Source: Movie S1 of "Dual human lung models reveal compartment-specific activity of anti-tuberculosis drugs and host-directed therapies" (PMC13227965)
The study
The authors set up two human in vitro lung models, alveolar macrophage-like cells made from blood monocytes and airway epithelium grown at an air–liquid interface (ALI), and use them to study Mycobacterium tuberculosis infection and test drugs.

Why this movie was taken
It is part of the basic description of the ALI cultures, which are meant to model airway epithelium. Airway organoids were grown from tumour-adjacent normal lung tissue of patients, dissociated, seeded on Transwell inserts, grown to confluency, then kept with medium only below and air above for about 3 weeks. The movie is a single greyscale panel of live light microscopy with a 60× objective; no fluorescent marker or colour is shown. The movie is cited with the description of the cultures before the infection experiments; its caption mentions no infection or drug. Scale bar 75 µm, printed at lower left. Frame interval and total duration are not stated, and no clock is printed.

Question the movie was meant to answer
Is there any movement in the living culture and, if so, where is it, what form does it take, and how is it organised across the field and over time?

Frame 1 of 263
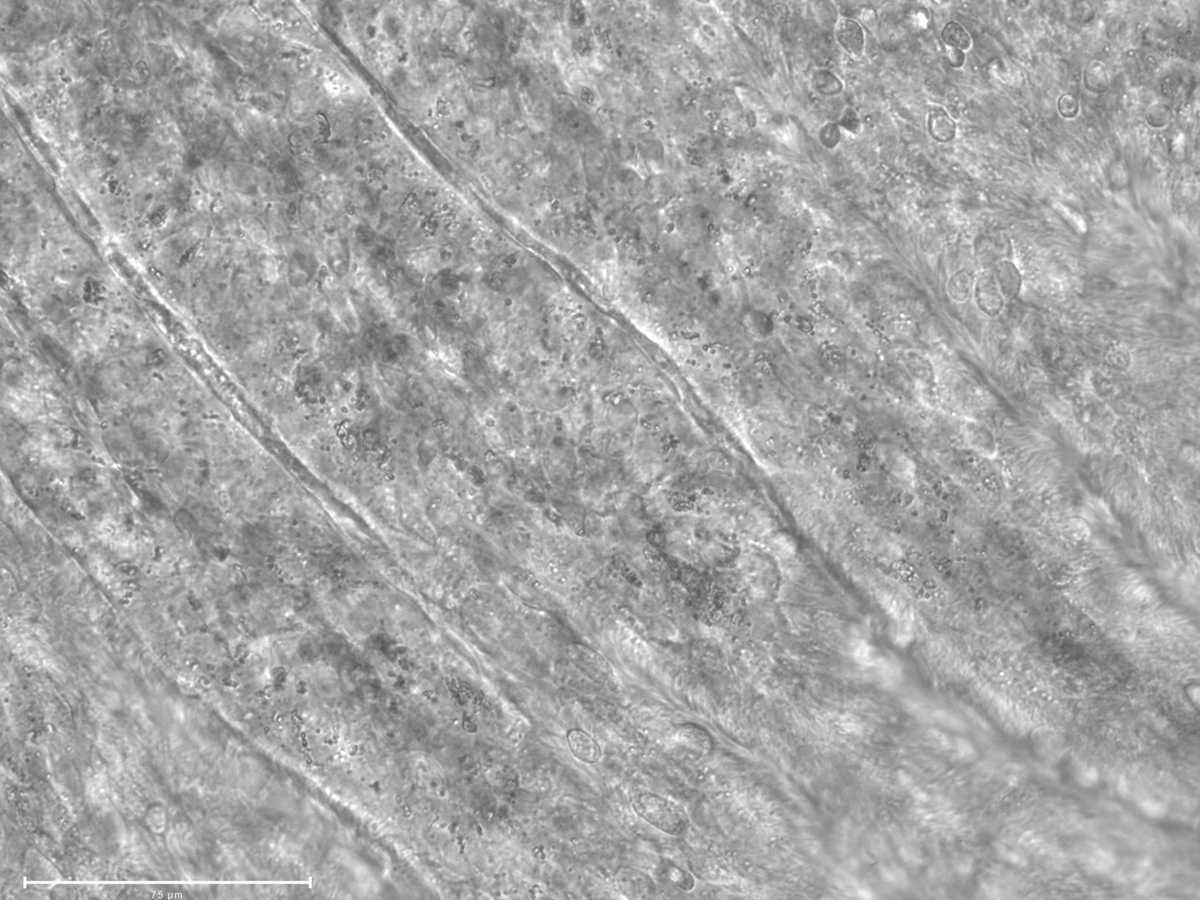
This is a human airway epithelium rebuilt from patient-derived organoid cells. In airway cultures of this kind, basal stem cells exposed to air typically differentiate over weeks into ciliated, goblet and club cells joined by tight junctions. Each ciliated cell carries hundreds of motile cilia, whose dynein motors burn ATP to slide microtubule doublets and bend the shaft, commonly around 10 times a second in other airway cultures. Coordinated beating pushes mucus, and trapped particles or bacteria, along the surface. The movie asks whether this culture has any such motion, and how it is arranged.

The epithelium now forms a continuous, crowded sheet without open gaps. Long, roughly parallel lines tens of micrometres apart cross it; they are far longer than single cells, so they are probably folds or furrows in the layer, though strands of mucus or features of the support are possible. Between them lie clusters of refractile granules, perhaps secretory material or debris, and a few rounded bodies about 8–12 µm across that may be shed or loosely attached cells. Toward two corners the surface has a fine, feathery texture that could be cilia, or simply tissue at another focal depth. A single unlabelled frame cannot identify cell types or show beating.

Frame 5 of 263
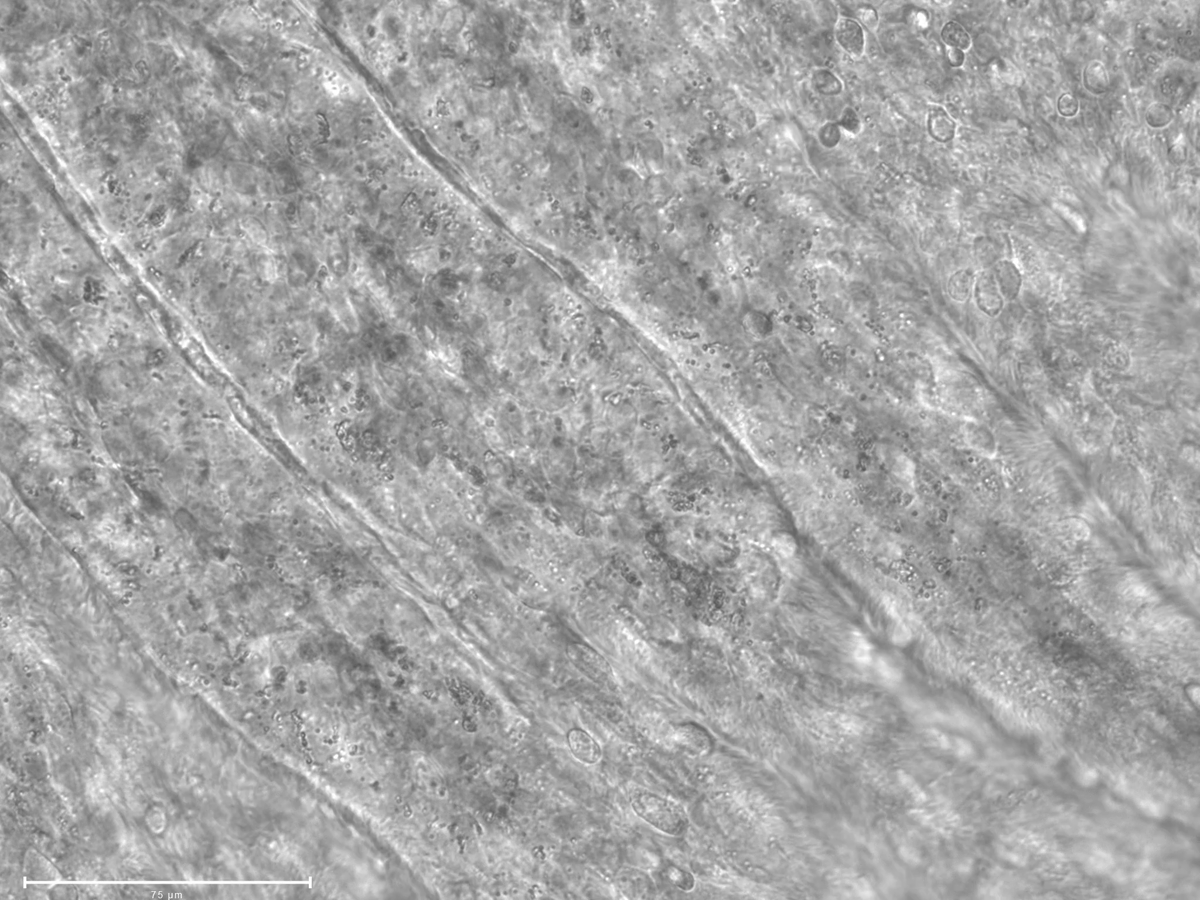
The culture is moving, and the motion is local: the long lines and a broad feathery zone around and beyond the trio of rounded cells change from frame to frame, together roughly a third of the field, while the granule clusters and rounded cells hold their places. That contrast argues against stage drift or the whole sheet contracting. Cilia beating at the apical surface are the likeliest motor. Beside the line near the trio, fine oblique streaks keep rearranging, as cilia or cilia-stirred mucus would, though individual shafts cannot be followed.

The long lines waver slightly and their paired edges change contrast without leaving their paths. Furrows edged with beating cilia would do this, and so would flexible mucus strands lying on the surface and shaken from below; these few frames do not separate the two. The still rounded cells sit inside the moving zone as fixed islands, so they are probably attached or held outside any strong flow. Without a frame interval, no beat frequency can be read.

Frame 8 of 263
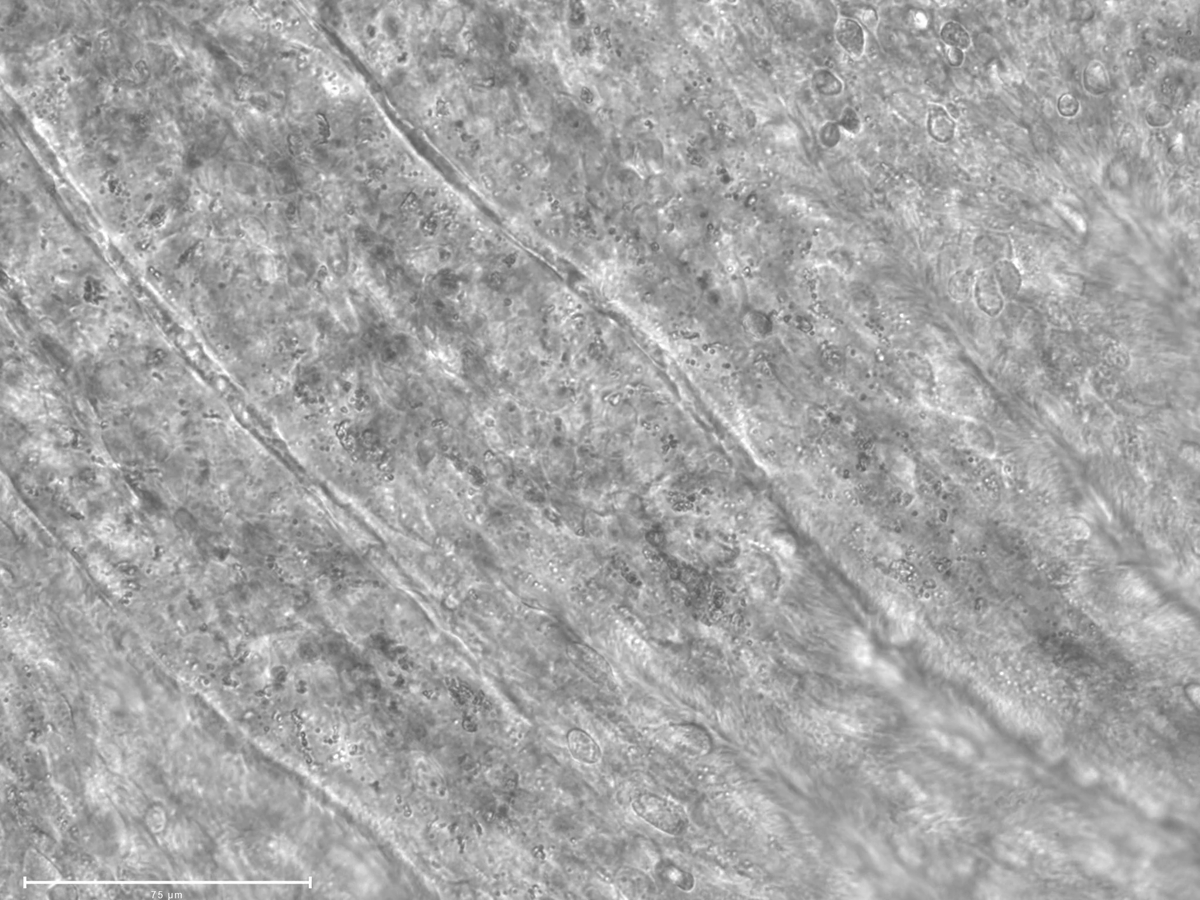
The epithelium keeps up the same local agitation without carrying anything along. The paired edges of the long lines shift and change contrast from frame to frame, while the forked line beside the oval cell keeps its branch point and its tip in place. The small bead next to the fork, the granule clusters and the oval cell also stay put. The line near the culture's lower-left edge and the feathery zones at the opposite side ripple too, so the activity occurs in several separate zones.

Cilia bending from fixed bases, alone or pushing on something tethered, would produce this pattern, although no posture has yet been seen to return. A fixed fork and tip fit mucus strands pinned at points and fit furrows fringed with beating cilia equally well. The still particles probably sit below the moving layer or stick to the surface, so they cannot tell us whether the fluid above them flows.

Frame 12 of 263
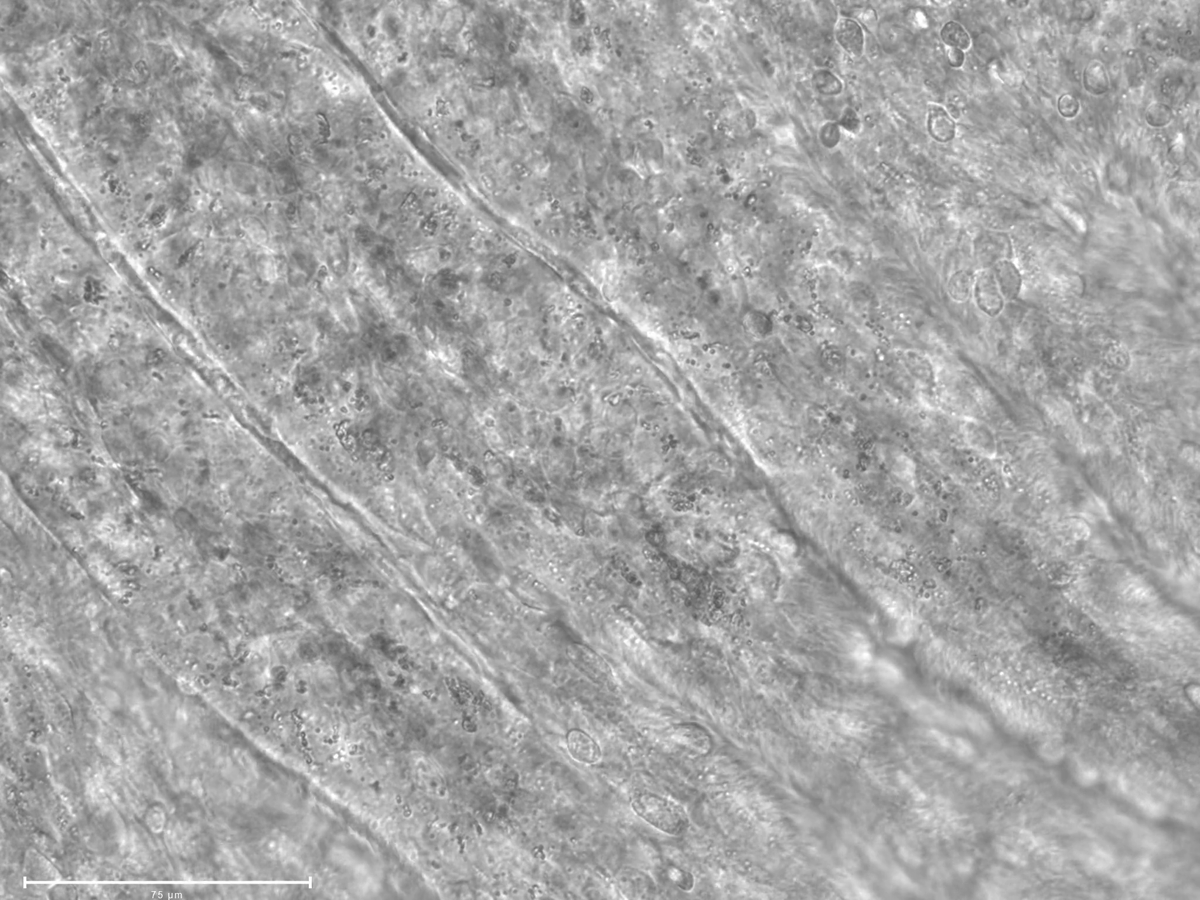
The epithelium moves conspicuously along the furrow beside the trio of rounded cells, where short, fine streaks lean outward from both sides of the dark line and keep changing their arrangement. The streaks look rooted at the line's edges and reach very roughly 5–10 µm, about the length of human airway cilia (6–7 µm in other work). That favours a furrow fringed with cilia seen partly side-on, with cilia-combed mucus still possible. The sharper lines elsewhere remain undecided.

Each arrangement still resembles the one just before it, then the likeness fades over the next few frames, so the fringe passes through successive postures and does not jump at random; a single slow stroke would look like this. The trio stays fixed, but a fainter rounded outline beside it grows clearer after the first frame, probably because the moving layer veils it less rather than because a cell arrived. Granule clusters still do not travel, so beating is likely but transport remains unshown.

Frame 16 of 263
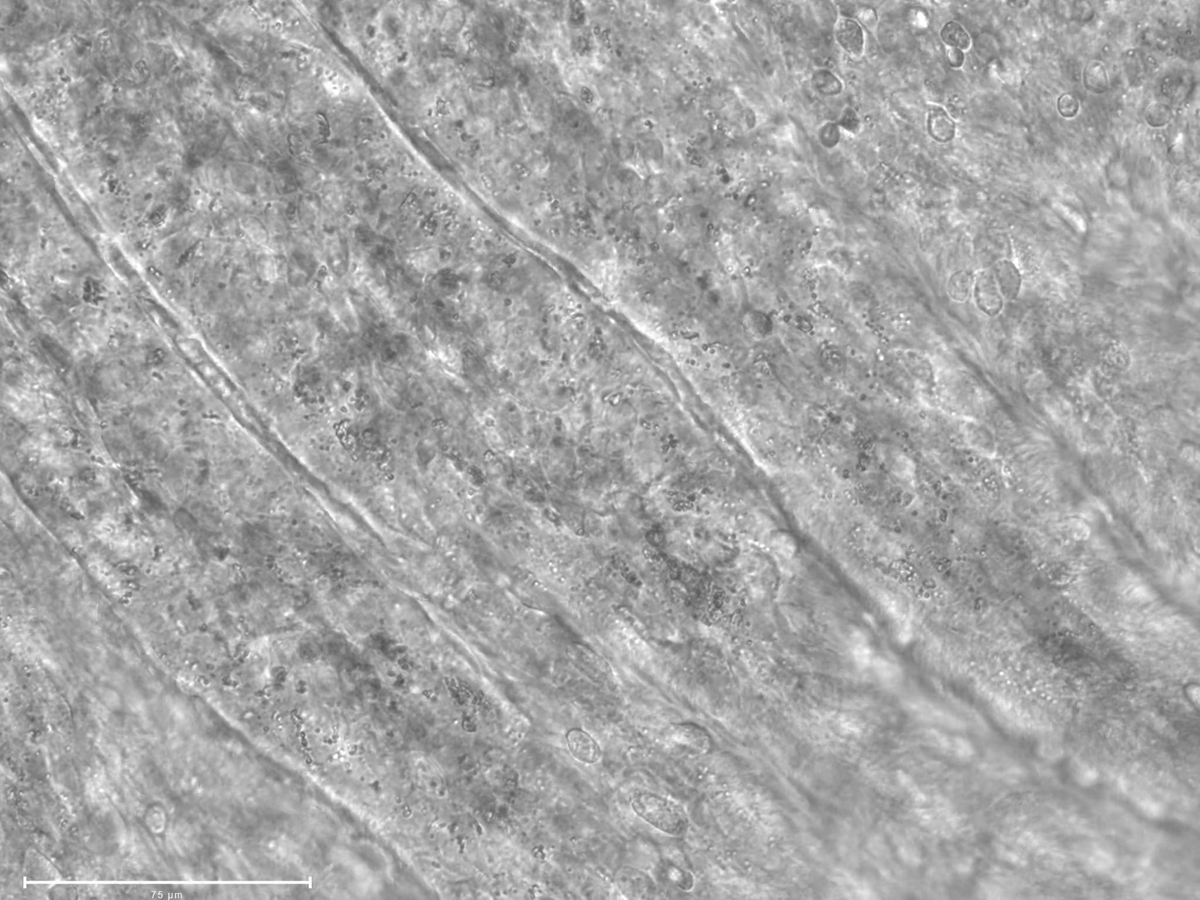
The epithelium keeps beating in place. Along the furrow beside the trio of rounded cells, the leaning streaks regroup in every frame, with fan-like tufts sharpening at different points on its flanks. This fits ciliated cells caught at different phases of their strokes. Neighbouring streaks often share an angle, which hints at local alignment, but no crest can be followed from tuft to tuft, so a coordinated wave remains unproven.

The faint rounded outline touching the trio is weaker again by the end, supporting a fixed cell intermittently veiled by the moving layer. The sharper lines change too: the one nearest the culture's lower-left edge fills in a previously faint stretch, and the next one's paired edges become more beaded, while both keep their paths. Probably cilia are shaking an anchored strand or a furrow's margins. The trio and granule clusters hold position, so transport remains unshown.

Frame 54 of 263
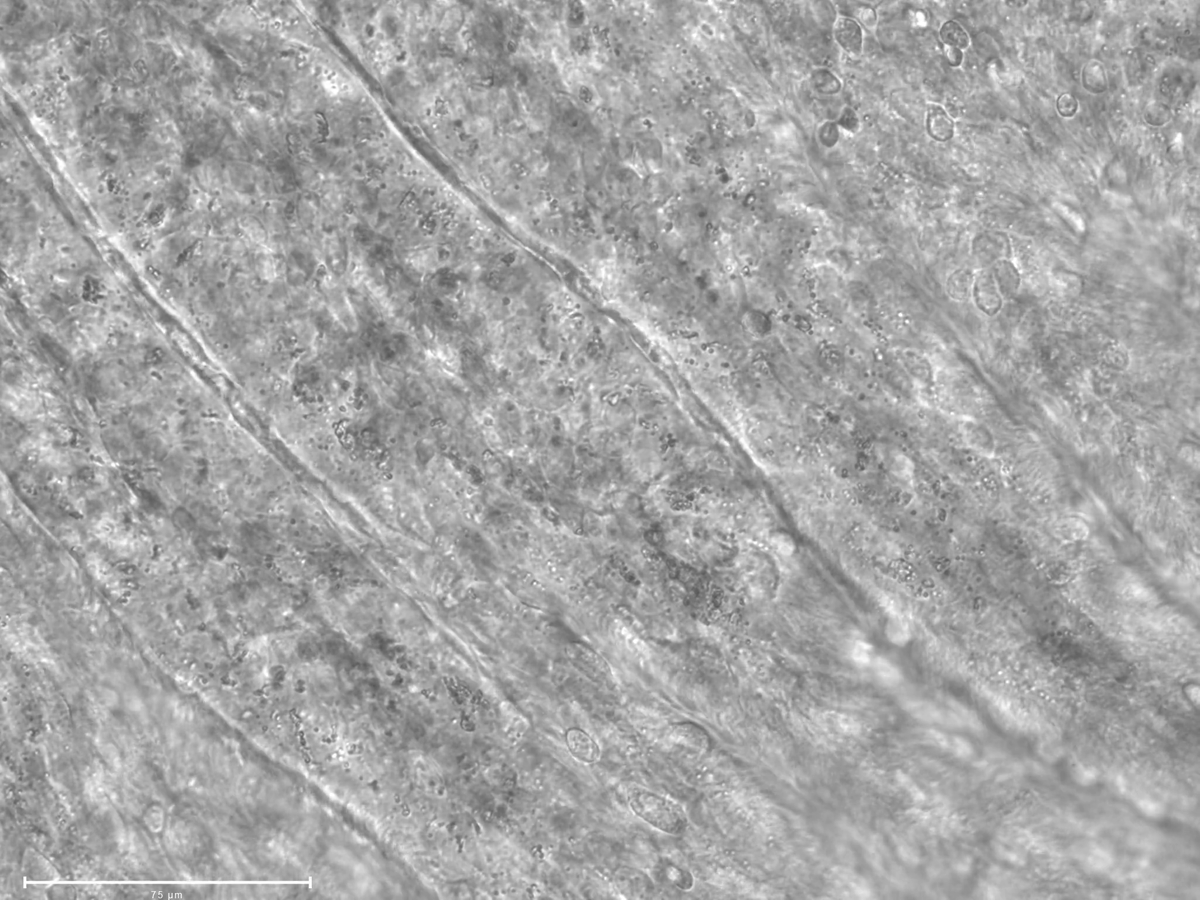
The epithelium is still beating in place, and dozens of frames on, its layout is unchanged: the furrows keep their paths, and the granule clusters, oval cells and trio hold their positions. Along the furrow beside the trio, the fringe now shows a recurring stroke-like posture. A tuft arches away from the furrow, lies closer along it, then arches again at nearly the same spot within roughly a dozen frames. Return to the same posture at a fixed base favours rooted cilia bending cyclically over loose mucus drifting past, although tethered mucus shaken by cilia remains possible. If the camera samples slower than the cilia beat, this apparent cycle may not be the true one.

The rounded outline touching the trio is clear again, having faded and returned, so a fixed cell repeatedly veiled by the moving layer still fits best. Sustained motion without displaced particles shows persistent activity, probably powered by dynein, but not clearance.

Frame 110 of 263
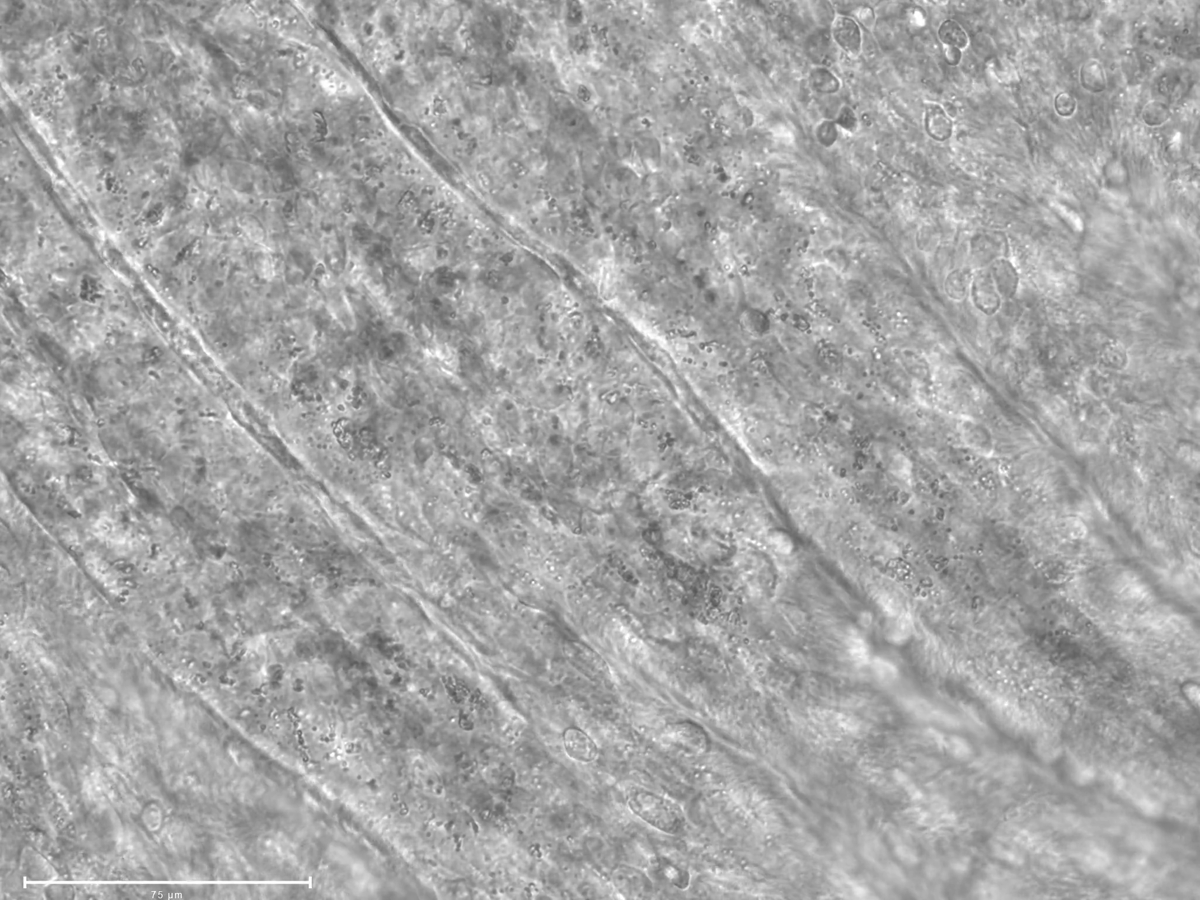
The epithelium keeps beating on an unchanged layout: over these fifty-odd frames, about four beat-like cycles, the furrows run along the same paths, and the granule clusters, oval cells and trio keep their arrangement. Clear activity now lies in the long paired-edge line on the side away from the trio. Its margins narrow, widen and kink slightly, while bright beads between them keep regrouping. Just beyond the beads, on the side away from the fork, light and dark bands repeatedly run along the line away from the fork, each covering roughly 8–10 µm in about 20 frames, with a new one starting about every 15 frames. Granules only a few micrometres away stay still.

Bands that restart in the same place and run the same way fit a short metachronal wave, with neighbouring cilia stroking slightly out of step on two facing furrow walls. Small parcels of mucus nudged along at each beat, or a tethered strand shaken by cilia, remain possible. Folding may also explain why motion looks so sharp along lines, because a tilted wall would present its cilia from the side. Flatter cells between the furrows could carry cilia above focus, so their stillness does not show they lack them. Net transport remains unshown.

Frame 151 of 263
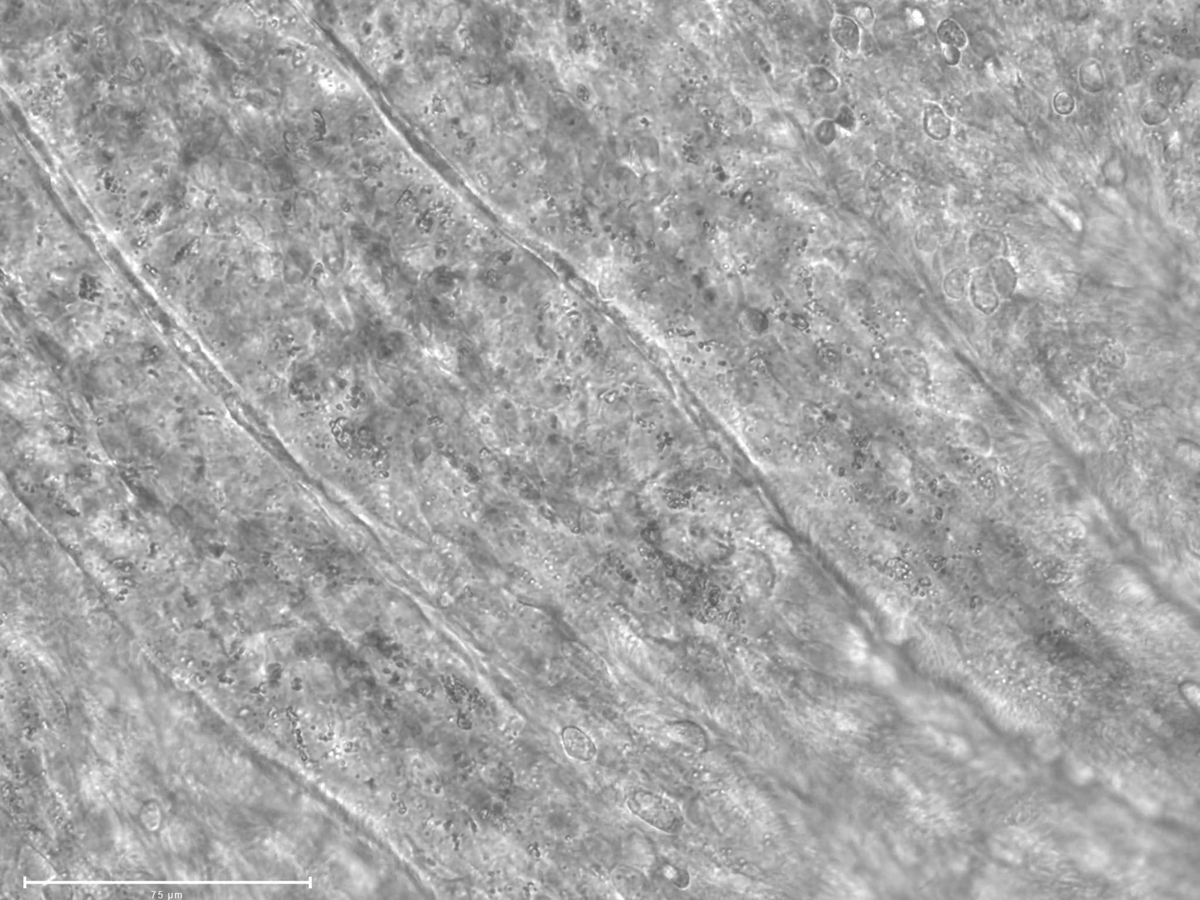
The epithelium sustains its beating on an unchanged layout: after roughly three more cycles the furrows, granule clusters, oval cells and trio keep their arrangement, and no slow contraction or shedding shows.

Within the paired-edge line, the central stretch opens into a broad, beaded band, then closes to a narrower, smoother one within about ten frames, while the granules beside it stay still. Neighbouring stretches are not all beaded or smooth at the same moment, which argues for many local motors rather than one pull along the whole line. The line is roughly 5–7 µm wide, about one airway cilium's length in other work, so cilia rooted on two facing walls could nearly fill the gap and probably appear as beads when bundled. Beside the beads, bands again run along the line away from the fork, one after another, over about 10 µm. Neighbouring cilia stroking in sequence would produce this, and in other airway epithelia such metachronal waves accompany effective mucus transport (PMC11444503). A pinned mucus strand shaken from below could look similar, and nothing is seen delivered beyond that stretch, so clearance is not shown.

